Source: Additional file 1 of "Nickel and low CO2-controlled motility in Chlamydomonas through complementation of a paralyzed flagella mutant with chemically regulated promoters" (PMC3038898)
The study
The authors work with pf14, a mutant of the unicellular green alga Chlamydomonas reinhardtii whose flagella are paralysed by a premature stop codon in the gene for radial spoke protein 3 (RSP3). They introduce an HA-tagged wild-type RSP3 gene under different promoters (nickel-inducible CYC6, low-CO2-inducible CAH1, or constitutive PSAD) and score swimming.

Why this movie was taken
It shows a transformant carrying PSAD:RSP3-HA, the strong constitutive promoter used as the control; a companion movie shows a nickel-induced CYC6:RSP3-HA transformant. It is a single greyscale field with bright cells on a dark background. No fluorescent marker is described; the HA tag is for Western blots. Movies were recorded with a Cool Snap HQ camera on a Nikon TE2000 inverted microscope, 10X objective. The contrast method, frame interval, duration and scale are not stated, and no clock or scale bar is evident. The file has 61 frames, about 38 distinct, so some are repeats.

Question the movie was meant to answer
Do cells of this transformant move, and if so, what fraction of them and in what manner?

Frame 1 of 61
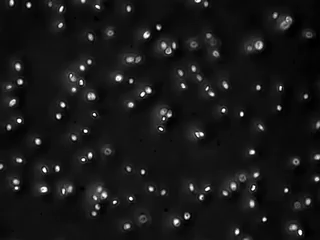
Each bright body is a single *Chlamydomonas* cell, an alga that normally swims by beating two anterior flagella in a breaststroke, pulling itself forward while rolling about its long axis. Inside each flagellum, dynein motors slide nine outer doublet microtubules past one another. Radial spokes carry mechanical and regulatory cues from the central pair to those dyneins. RSP3 anchors the spokes to the doublets, so pf14 flagella, lacking it, assemble without spokes and are paralysed. Here a constitutive PSAD promoter drives RSP3-HA, and the test is whether enough protein is made and built into spokes to restore beating, and in how many cells.

Roughly 120 cells share this field, mostly single and round to oval. Others sit in pairs or groups of three or four, which could be daughters that have not separated, cells stuck together, or cells overlapping at different depths. The faint ring-like cells are probably out of focus, so the population occupies some depth of liquid rather than one plane. Flagella are not resolved at this magnification, so rescue must be read from displacement of the cell body. One frame cannot tell swimmers from paralysed cells: this is the starting map of positions against which movement will be judged.

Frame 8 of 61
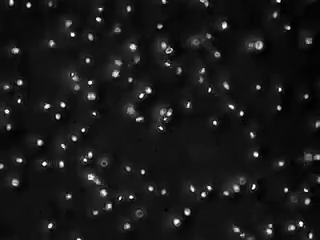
Some of these cells are swimming, so in them RSP3-HA has evidently been built into spokes that let the flagella beat. Between a quarter and two-fifths shift by more than one body length, but fewer than a quarter travel several; another fifth shift by only part of a body length, and the rest stay where they started. Two touching cells in the lower left part, one now heading up and the other down, have separated. The central pair has also split: one cell turns up, while the other runs left just below the resting central cluster. At least those groups were therefore swimmers crossing or touching, not undivided daughters.

Headings are scattered and movers pass stationary neighbours, which rules out bulk flow and is far beyond Brownian jitter. Most tracks advance steadily in one direction, as expected if both flagella pull in a sustained breaststroke; the strokes themselves are unresolved.

The stationary cells may have too little RSP3-HA, have lost or not regrown flagella, or be stuck to glass. This interval cannot separate these.

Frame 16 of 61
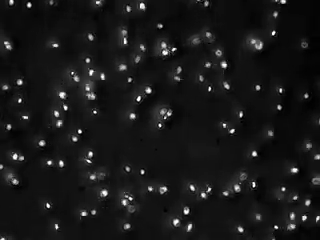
The population now shows a wide range of paces rather than a clean split into swimmers and non-swimmers. The fastest example is the cell from the split central pair that ran left. It leaves the side of a slowly shifting cell left of the central cluster and crosses about fourteen body lengths in five even steps of some two and a half, passing another slow cell. Sustained progress like this needs continued, roughly balanced beating of both flagella, so its RSP3-HA probably supports working spokes in both.

Another swimmer appears to slow on reaching a stationary double-lobed body left of centre, rounds its lower side and continues left. Contact or hydrodynamic deflection would explain this turn without a beating defect.

Roughly one cell in seven shifts by only part of a body length over the whole interval, and a similar number by one to three. Motility therefore looks graded, as partial spoke assembly might produce, though drag near glass or weak twitching would also give slow cells. The central cluster and about two-fifths of cells keep their positions. Adhesion or flagellar loss could hold these, so non-movers cannot be counted as unrescued.

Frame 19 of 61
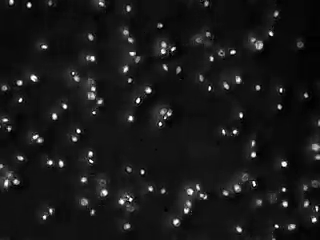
Swimming continues, and the rescued cells again show a range of speeds. In the group of four left of centre, one cell swims up and leftward and another down and leftward in steps of a little over two body lengths per distinct frame (repeated frames are not pauses). The other two stay behind, one still and one creeping. Such near-straight paths fit continued, balanced flagellar beating. The downward swimmer comes alongside a resting cell that barely shifts, so again current is not carrying the cells.

A cell in the upper left also holds a steady leftward course, at about a third of that pace. Fewer working spokes could slow the beat, but so could swimming partly along the optical axis or drag near the glass.

The central cluster stays put, while several lower-right cells relocate. Up to three in ten cells shift by more than a body length in these two steps, and more if the creepers are counted.

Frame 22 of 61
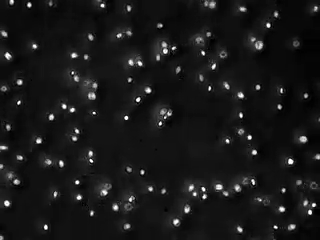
Rescued cells hold their course and pace, as sustained beating of both flagella would allow. The fast cell that left the group of four has reached the left margin and swims up and left in two nearly equal steps of a little over two body lengths. The slower leftward cell in the upper left keeps to about one body length per step, a third of that distance, and stays in focus. Its slowness is therefore less likely to come from swimming steeply along the optical axis, leaving a weaker beat, perhaps from fewer spokes, or drag near the glass.

In the lower left, two neighbours part, one heading up and the other down, again as independent swimmers. Right of centre, a slow swimmer changes from a bright body to a ring as it advances, probably leaving the focal plane.

The central cluster and many single cells hold still. Counting creepers, roughly two-fifths of the cells now relocate, but such a short interval cannot distinguish paralysed cells from stuck or pausing ones.

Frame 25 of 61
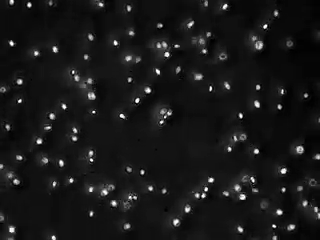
Rescued cells go on swimming under their own power, and a few now bend their paths. The clearest test is in the lower right, where one swimmer passes between two resting cells in steps of about two body lengths. Neither neighbour shifts, so its own flagella must be driving it. Other swimmers right of the central cluster and left of centre keep nearly straight courses.

In the right half, another cell drops down and leftward under an out-of-focus cell, then climbs on its far side. This arc could come from a brief imbalance between the two flagella, which is how *Chlamydomonas* steers, or from deflection by its neighbour. One bend is not evidence of incomplete rescue.

Two cells farther right progress at roughly half the fast pace or a little more, which again supports graded motility. The central cluster stays essentially in place, and by eye about two-fifths of the cells still relocate.

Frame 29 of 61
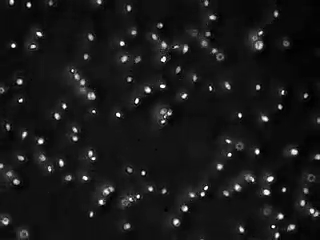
Rescued cells keep beating steadily enough to hold their speed, and they do so in opposing directions within the same patch of liquid. In the lower right, one swimmer leaves a loose group heading right in two nearly equal steps of just under two body lengths. Another comes down and leftward at about two-thirds that pace, until the two lie close together. No current could carry neighbours oppositely, so each is driven by its own flagella, and their unequal speeds again suggest graded motility, though depth could contribute.

Right of and above the central cluster, an apparent pair resolves into one swimmer going down and left and one cell that stays. Swimmers and non-swimmers thus coexist at close range, so local conditions alone probably do not decide who moves. A cell farther right descends, then bends rightward without slowing much, as a brief flagellar imbalance would produce.

The central cluster remains still, and roughly two-fifths of cells relocate.

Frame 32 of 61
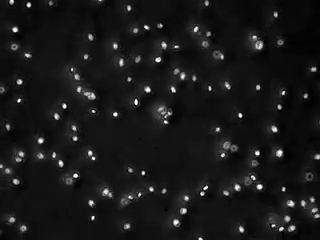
The rescued cells keep their own courses even after close encounters. In the lower right, the two swimmers that had come close together separate: one runs right and downward, while the other continues left and downward at about half its pace. Both hold nearly equal steps, so their beating is apparently not disrupted, and the speed difference persists, supporting graded motility.

Right of the central cluster, one cell climbs quickly while changing from bright to ring-like, so it is probably swimming out of the focal plane. In the upper left, another makes the same change almost in place. It may be swimming steeply or sinking, and lateral displacement alone would miss it, so my fractions could undercount swimmers.

A swimmer from the upper right reaches the central cluster and can no longer be picked out there. It may be passing over or under, or have stopped. The original members barely shift. About two-fifths of the cells still relocate.

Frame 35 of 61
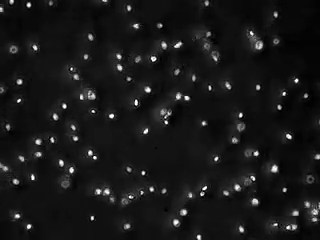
The swimmer lost at the central cluster in the last interval had most likely passed over or under it. A cell emerges on the far side and continues down and left in steps of about two body lengths, while the original members stay put. Its sustained beating apparently was not interrupted by the cluster.

Right of the cluster, the climbing swimmer remains ring-like but advances up and right by nearly two body lengths per distinct frame. It is therefore travelling mainly sideways in another focal plane. A neighbouring ring-like cell climbs at roughly a third of that pace while sharpening, so part of its motion may be along the optical axis.

Left of these two, another cell heads down and left, then turns sharply up without losing speed. That fits flagellar steering, an imbalance between the two flagella, better than failing propulsion. Many single cells still hold position, and by eye about two-fifths of the cells relocate.

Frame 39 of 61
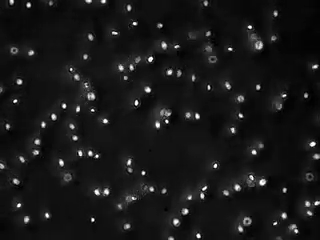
Rescued cells keep their propulsion through crowded patches and turns. The swimmer that emerged below the central cluster bends from down-and-left to straight down with steps still near two body lengths, so steering does not visibly slow it. Another, from the pair just above and right of the cluster, passes over or under it to the lower left. The cluster barely shifts, weakening any idea that it traps cells by contact.

Right of the cluster, a ring-like swimmer climbs around a resting cell in an arc, in nearly equal steps, leaving that cell in place. A slower climber nearby sharpens into focus yet still covers less than half that distance. Weaker beating, perhaps from fewer working spokes, or drag near glass therefore remains plausible. To their left, a cell blurs while swimming left, then turns sharply upward, combining steering with a change in depth.

By eye, about two-fifths still relocate; a persistent still group remains, its cause unresolved.

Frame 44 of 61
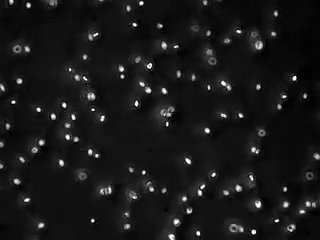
Rescued cells keep their individual paces while steering, so turning and beating strength appear largely independent here. The swimmer that had crossed the central cluster leaves it down and rightward, in three nearly equal steps of about two body lengths. Of the two cells just right of the cluster, the sharper one descends and then curves right at about half that speed without slowing. Slight asymmetry between two weaker but working flagella would explain this, as would swimming close to glass. Its ring-like partner moves to the cluster and curves up along its edge, where it is hard to separate from the resting members.

Farther right, one cell climbs leftward at roughly one body length per step past a motionless neighbour, and another out-of-focus swimmer descends leftward. A cell below creeps at about half a body length or less. Such a spread supports graded motility, possibly from differing spoke assembly, which this movie cannot measure. About two-fifths still relocate by eye.

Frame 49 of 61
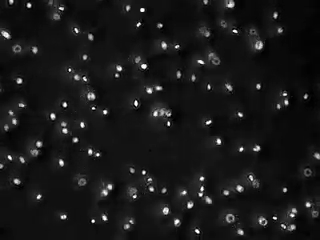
Rescued cells keep swimming at distinct paces, and passing one another still does not transfer motion. The fast swimmer that had crossed the central cluster continues down and right, passes over or alongside a resting pair, and emerges beyond it after three steps of roughly two body lengths. The pair stays put, so the swimmer's own flagella are driving it. In the upper left, another swimmer crosses a near-stationary cell and separates on its left at about one body length per step.

Right of the cluster, one cell descends, then turns rightward with steps shrinking from about one and a half body lengths to about one. Turning can thus accompany slowing, through a change in beating or motion out of the plane. The slow cell that had been climbing turns down and left at about one body length per step, leaving an unmoving neighbour behind, again consistent with graded motility.

The central cluster's resting members stay in place while visitors come and go around them: a bright swimmer arrives from above and moves down its left side, and the ring-like visitor shifts from its right edge to its left. Up to two-fifths of cells still relocate, counting those that could not be followed.

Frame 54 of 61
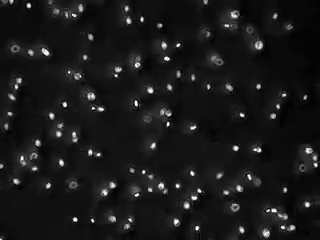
Rescued cells keep swimming, and two leave the central cluster. Both are visitors rather than original members. The bright cell that had arrived from above heads downward in steps that lengthen from rather more than one body length to about two, while the ring-like visitor moves off the left side, turning as it goes. The resting members stay in and just below the cluster, so it is a small resting core that swimmers pass by or over without visibly stopping.

Right of the cluster, two swimmers pass close by on different courses. One curves from downward to rightward, then slightly upward, at nearly constant pace, as a mild flagellar imbalance would produce. The other keeps nearly straight, down and left, so the encounter did not visibly disrupt its beating. A nearby cell moves left at a little under one body length per step, again consistent with graded motility.

In the upper left, a fast swimmer crosses the resting ring-like cell and its neighbour without slowing. Roughly two-fifths still relocate by eye.

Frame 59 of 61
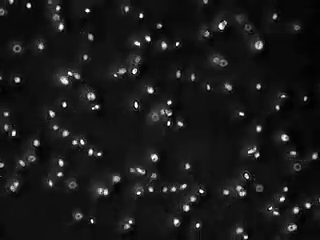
Rescued cells show that working flagella need not carry a cell far. The ring-like cell left of the central cluster loops up and left, then right, then down, in similar steps of roughly one and a half to two body lengths, yet ends about one body length from its start. Such a tight turn suggests one flagellum is pulling more strongly, or that the cell is swimming close to a surface. Counts based on net displacement therefore probably miss some swimmers.

Below the cluster, two other swimmers hold even steps of similar length. One climbs away from a resting group, while the other curves downward and reaches a resting pair that stays in place. Two slower cells approach the cluster from above and from the right at about one body length per step or less, while its core stays still. Left of centre, two neighbours creep apart at under half a body length per step. Others, such as the double-lobed body left of centre, do not move at all, so the spread of motility runs from none to fast. Up to two-fifths relocate, counting those that could not be followed.

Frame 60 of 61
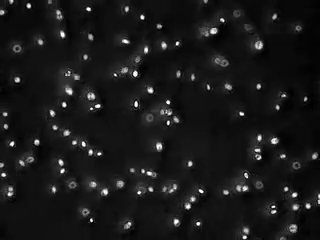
Rescued cells are still propelling themselves in this single step, fast and slow side by side. Below the central cluster, the climbing swimmer advances about one and a half to two body lengths toward it, holding its pace as sustained beating would allow. The looping ring-like cell now drifts left by less than a body length, slower than in its loop; weaker beating or movement in depth could explain this. The slow cell on the cluster's right closes in by about one body length, while the resting core holds.

Elsewhere, apparent groups resolve into independent cells: in the lower left one member of a touching pair swims up and left, leaving the other in place, and a bright pair in the upper right splits, both cells moving apart. Left of centre, the two creepers barely shift, too little to confirm beating. About two-fifths of the cells shift detectably in this one step, but no more than a quarter do so by a full body length. Rescue by PSAD:RSP3-HA is therefore clear in many cells but unproven in the still ones.

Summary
*Chlamydomonas* swims when dyneins bend its two flagella, and radial spokes, anchored by RSP3, regulate those dyneins. The pf14 mutant lacks RSP3 and is paralysed. In this transformant, PSAD-driven RSP3-HA evidently restores beating in many cells, although flagella, spokes and protein are not visible here.

Frame 1 maps about 120 cells. By frame 8 many have swum on scattered headings, and some apparent groups have split. Through frames 16-60, swimmers keep crossing the field, the fastest at about two to two and a half body lengths per distinct frame and others at half that or less. Neighbours going opposite ways (frames 29-32) and swimmers passing unmoved cells (frames 25 and 49) exclude bulk flow. Arcs, sharp turns and a loop (frames 25, 35-39 and 54-59) suggest changing flagellar balance. Between swimmers and still cells lies a third class that creeps by a tenth to a third of a body length per step, in many directions. A still group, including a central core, persists throughout. The overall pattern is steady. No clock is shown here. The companion movie's clock gives 0.14 s per distinct frame; if this one shares it, which is a guess, the movie lasts about 5 s and the fastest cells swim some 15 body lengths per second.

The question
The movie answers this partly. It shows clearly that many cells move: frames 8, 25, 29-32 and 35-39 show sustained, self-driven swimming, mostly straight or gently curved, with some sharp turns and graded speeds.

The fraction depends on the threshold and the time allowed. In two or three distinct steps, between about one-seventh and two-fifths of cells shift by more than a body length, and a further sixth or so by less. Of 56 cells followed from frame 1 to frame 60, 29 stay within one body length, 18 reach one to three and nine go farther; the other half were lost, largely as fast swimmers, crossings or exits. At frame 60, 57 of 119 starting positions still have a cell within a body length. So roughly half to three-quarters of cells relocate at some time, though the slowest need not be swimming. In the companion movie of a nickel-induced CYC6:RSP3-HA transformant, one cell obviously swims among about two dozen and nearly all the rest hold position, so creeping here is more than imaging jitter. Still cells cannot be called unrescued, and without a pf14 or wild-type movie, how complete the rescue is remains unknown.

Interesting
1. Swimmers keep different paces. One cell right of the central cluster stays at about one body length per step or less from frame 33 to 60, while neighbours go at about twice that. Spoke number may limit beating, though depth, drag or cell age could contribute. The slowest creepers may not be beating at all: paralysed-flagella mutants glide on glass, pulled by intraflagellar transport at about 1 µm/s (PMC3679542). I am confident of the spread, not its cause. High-speed imaging of beat frequency and waveform, then spoke counts by electron microscopy, in pf14, wild type and this strain would test it; adhesion-blocked chambers would separate gliding.

2. Some still cells are large or double-lobed, such as the one left of centre and the bright one in the upper right, both in place from frame 1 to 60. They may be dividing, when *Chlamydomonas* resorbs its flagella (PMC3273483), or daughters still held in the mother wall, rather than failed rescues. This is a guess, since overlap could look similar. Higher magnification, flagellar staining and synchronised cultures would test it.

3. One cell loops back almost to its start (frames 54-59) at a fairly even pace. This could reflect unequal spoke repair in the two flagella, normal steering, or swimming near glass. My confidence is low, from one cell. Three-dimensional tracking in deep chambers, with each flagellum filmed, would separate these.

